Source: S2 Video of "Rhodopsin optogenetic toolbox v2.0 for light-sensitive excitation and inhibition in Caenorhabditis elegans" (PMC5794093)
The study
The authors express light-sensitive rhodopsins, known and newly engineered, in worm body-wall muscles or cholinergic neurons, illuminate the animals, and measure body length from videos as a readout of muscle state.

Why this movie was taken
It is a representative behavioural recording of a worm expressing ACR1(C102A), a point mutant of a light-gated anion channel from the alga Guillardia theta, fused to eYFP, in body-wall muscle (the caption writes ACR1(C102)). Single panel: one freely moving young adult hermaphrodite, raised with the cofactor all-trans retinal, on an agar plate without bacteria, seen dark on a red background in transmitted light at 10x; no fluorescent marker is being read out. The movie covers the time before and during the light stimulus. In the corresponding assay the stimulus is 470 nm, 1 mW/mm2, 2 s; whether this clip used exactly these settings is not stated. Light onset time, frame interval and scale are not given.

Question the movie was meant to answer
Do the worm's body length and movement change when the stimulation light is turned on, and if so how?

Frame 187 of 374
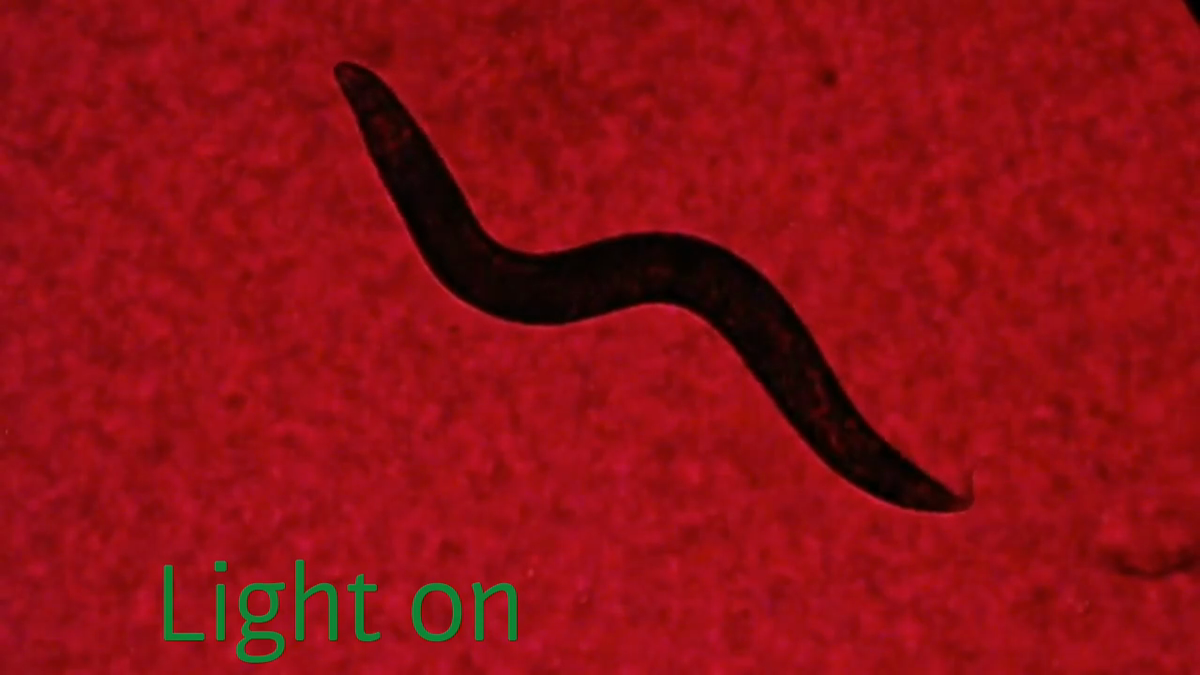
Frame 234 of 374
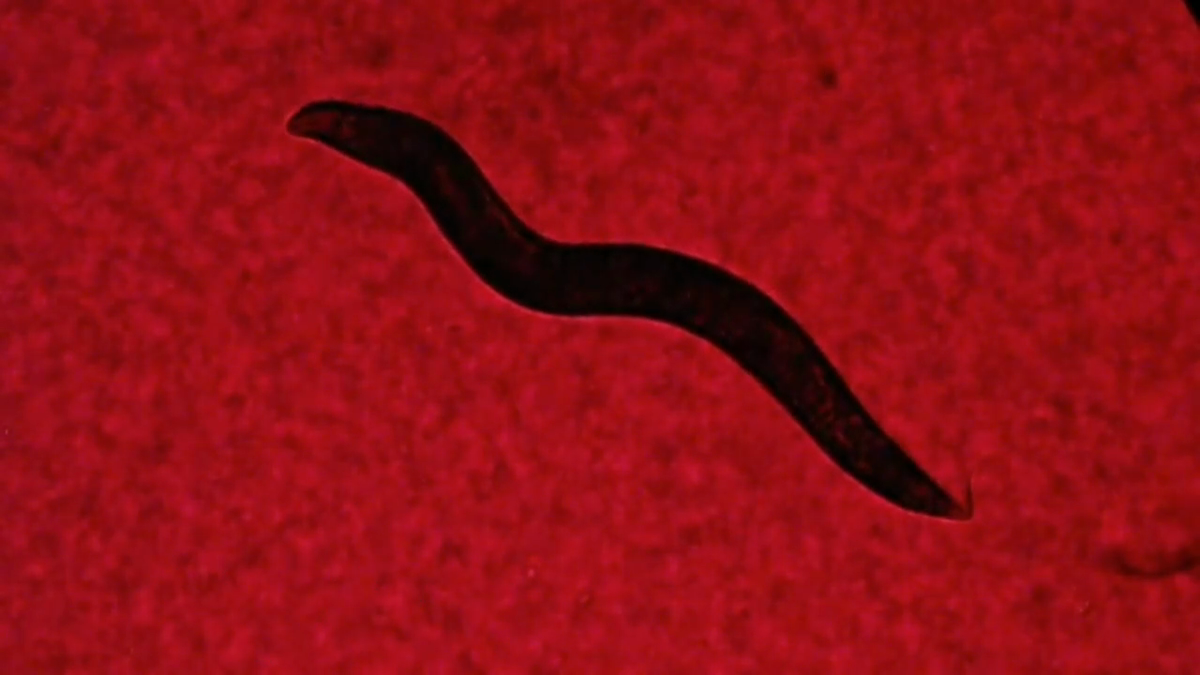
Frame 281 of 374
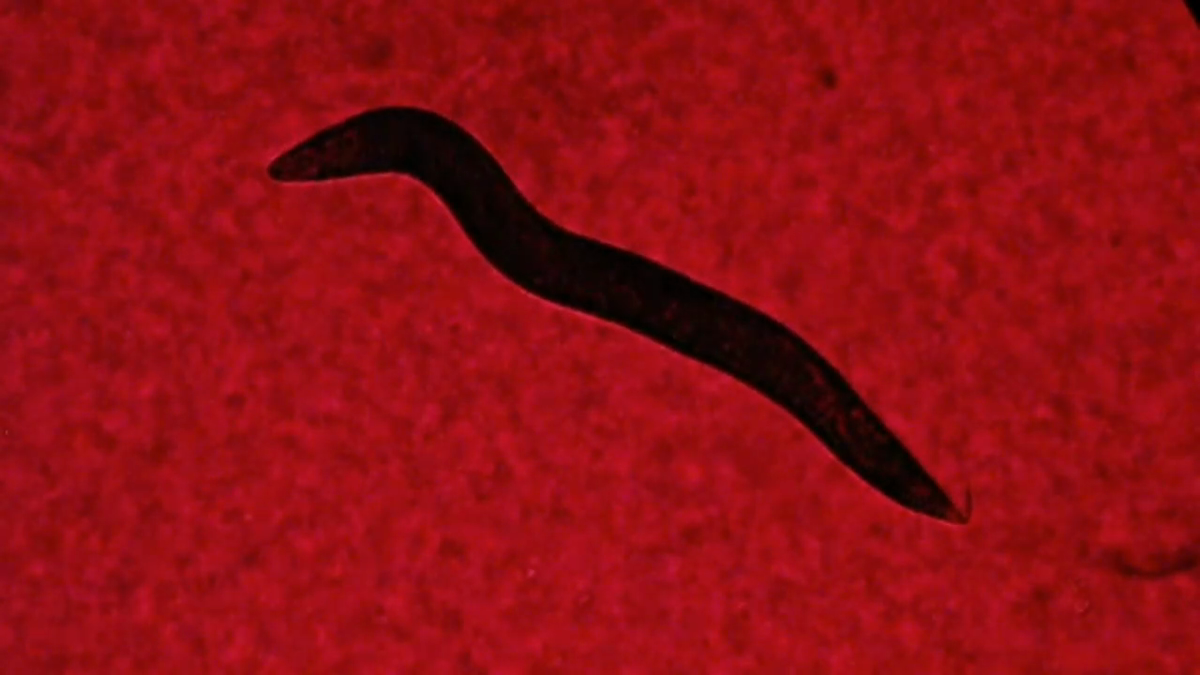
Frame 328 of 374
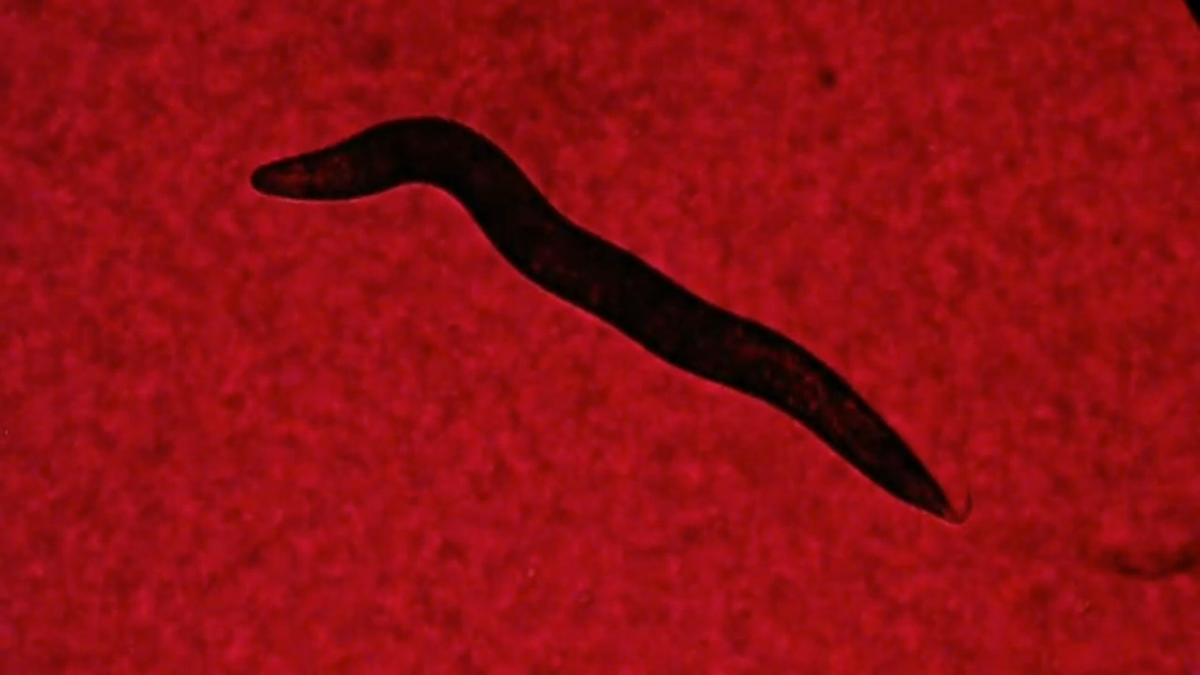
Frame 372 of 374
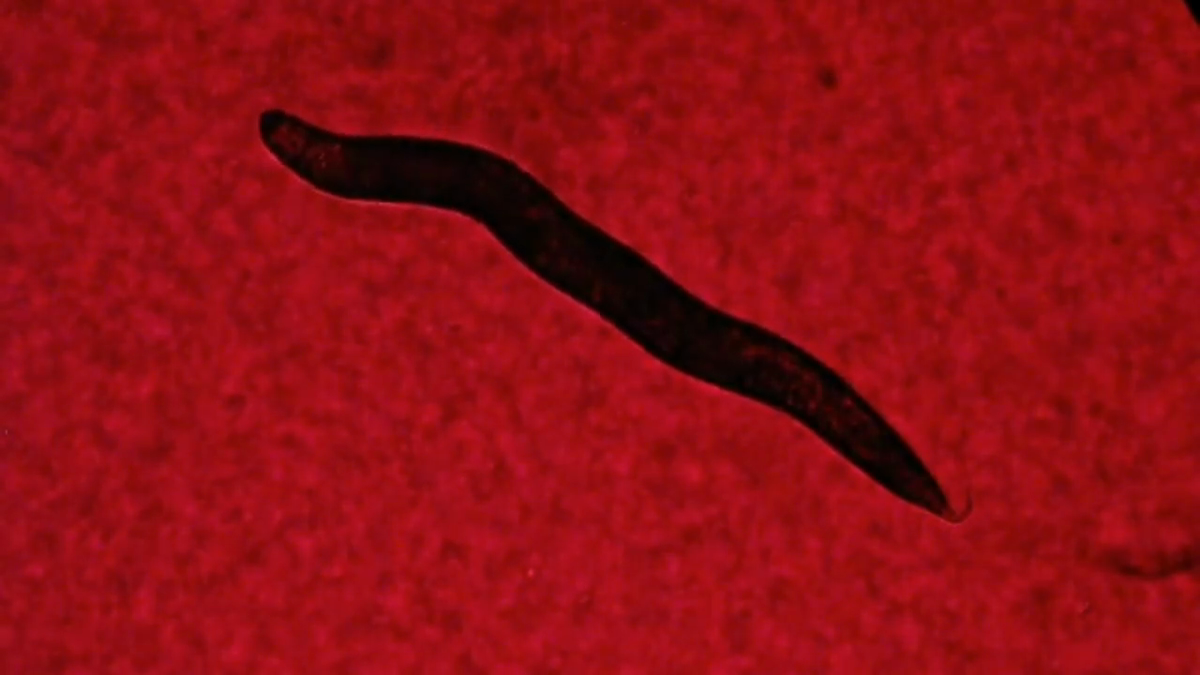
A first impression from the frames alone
A new neck bend crowds up against an older bend that does not travel tailward. Seen: in pre-light crawling, successive opposite bends are widely spaced and move tailward. During and after light the head forms a new neck bend, but the next bend behind it hardly moves, so around 234 to 257 the two lie visibly closer together, roughly half the earlier spacing by eye. The older bend then fades in place and the neck bend persists to about 363. Inference: wave initiation in the head continues, but transmission stops near the neck-trunk boundary. This could be silenced trunk muscle failing to follow, or proprioceptive coupling lost because the muscle no longer bends the next segment.

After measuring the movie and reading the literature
Head keeps bending while the trunk wave stalls
In one worm whose body muscles were relaxed by light, the head and neck went on making slower bends, but these no longer travelled down the trunk, so new bends stacked up about half as far apart as before.

A crawling worm makes bends at the head and passes them tailward. In this single worm I traced the midline in every frame and mapped curvature along the body. There is no no-retinal control, no second worm of this strain and no calcium or expression image, so what follows establishes the movement and not its cause.

Before light, a neck bend travelled to mid-body at 0.73 body lengths per 100 frames, and neighbouring opposite bends lay a median 0.37 apart. At light onset (frame 169) the mid-body bend stopped at 0.57 and began to fade. The next bend crept from 0.23 to 0.35 and then nearly stalled. A new neck bend appeared near 0.18, grew, and later crept to 0.30. At 234-281 the two front bends were 0.19 apart; spacing of 0.20 or less was seen in 22 of 24 of those frames and in 0 of 79 before light. The first reader's description holds, with two corrections: crowding starts during the light, and the older bend creeps first.

The head was only partly spared. Its activity and the neck's fell by up to about half or more, while the rear half fell several-fold and kept falling after light off; displacement nearly ceased. Because the wave slowed more than the head rhythm, shorter spacing is expected, though this sum is rough and overshoots the pre-light value. In two other stopped worms spacing also shrank, but mildly (to 0.24-0.25) and without new neck bends; in one of them it changed little during the light itself. In the one pre-light head dwell the reverse happened: the trunk bend travelled on.

The simplest cause is relaxed trunk muscle: bends fade in place, the body lengthens by up to 4.7% and is still 2% long at 321-350, and this channel relaxes over about 26 s. Why the head differs is untested. Lost proprioceptive signalling may contribute, but a silenced trunk cannot show whether its motor neurons still gave commands. The reader's inference is therefore partly supported: failed transmission is seen, its mechanism is not.

The paper reports elongation and 'reduction in locomotion' and plots length only. Nearest published work: neck-muscle inhibition uncouples and slows the head (PMC5780042); ACR1 in AS motor neurons blocks the wave (PMC6173582); muscle silencing slows worms gradually where neuronal silencing stops them at once (PMC3357435). What remains new is one measured instance, in one worm, of halved bend spacing under whole-body muscle silencing.

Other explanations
(a) Lost proprioceptive coupling: passive trunk muscle fails to bend the next segment, so B-type motor neurons are not recruited. About 35% as a contributor, 10% alone. For: PMC5780042 shows neck-muscle inhibition uncouples and slows the head. Against as sole cause: trunk bends fade and the body lengthens. The deciding test (trunk motor-neuron calcium, or silencing a short region) cannot be run here.
(b) Patchy or weaker opsin in head muscle: about 40% as the reason the head is partly spared. For: extrachromosomal array and uneven head fluorescence in Fig 3c. Against: the authors chose low-mosaic lines, and head amplitude does dip in light. Stronger nerve-ring drive or lower load on the head are equally untested alternatives.
(c) Spontaneous pause or light avoidance: about 10%. The one comparable pre-light event (head dwell, frames 45-110; n = 1) went the other way: the trunk bend travelled on and spacing widened to 0.55. One event and no no-retinal control do not exclude it.
(d) Artefact of stretch, smoothing or tracking: under 2%; two tracking resolutions and four smoothing scales agree.

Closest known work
Nearest: PMC5780042 (opened; Fouad 2018). Inhibiting neck muscle (myo-3::NpHR, body 25-45) uncouples head from tail bending and lowers head frequency. Same: head slows and uncouples. Different: regional light, swimming, tail keeps oscillating. What is left as new: under whole-body stimulation of a slow anion channel in a crawling worm, a measured halving of bend spacing with the trunk wave stalled, in one worm.
PMC6173582 (opened): ACR1 in AS motor neurons blocks the body wave; local inhibition blocks it behind that point in about half of animals; kymographs. Different: neurons, not muscle.
PMC8560089 (opened): brief head-muscle inhibition straightens the body passively; short pulses.
PMC3357435 (opened): Arch in muscle slows worms, then gradually paralyses them, while neuronal Arch stops them at once; no bend analysis in the passages read.
Wen 2012 is known here only as discussed in PMC5780042, and Leifer 2011 only from memory; the ids tried were not in the open collection.

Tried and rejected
Stretch, smoothing and tracking resolution as causes of crowding: rejected. Stage motion: none at 170-330. Complete stop of bending: rejected, head activity persists. My own first wording, that the head was essentially spared: narrowed after time-smoothed activity showed head and neck reduced too. My wording that length had nearly recovered: withdrawn (+2.0% at 321-350). A fixed wall behind the neck: rejected, bends B and C creep tailward. Spacing change as specific to this construct: rejected in its mild form (2 of 2 other movies), though spacing of 0.20 or less occurred only here. A faint stationary bend near 0.61 BL after frame 281 (amplitude about 2.5) was noted and not pursued. Failed runs: blank first frame and time-out on S3, redone.

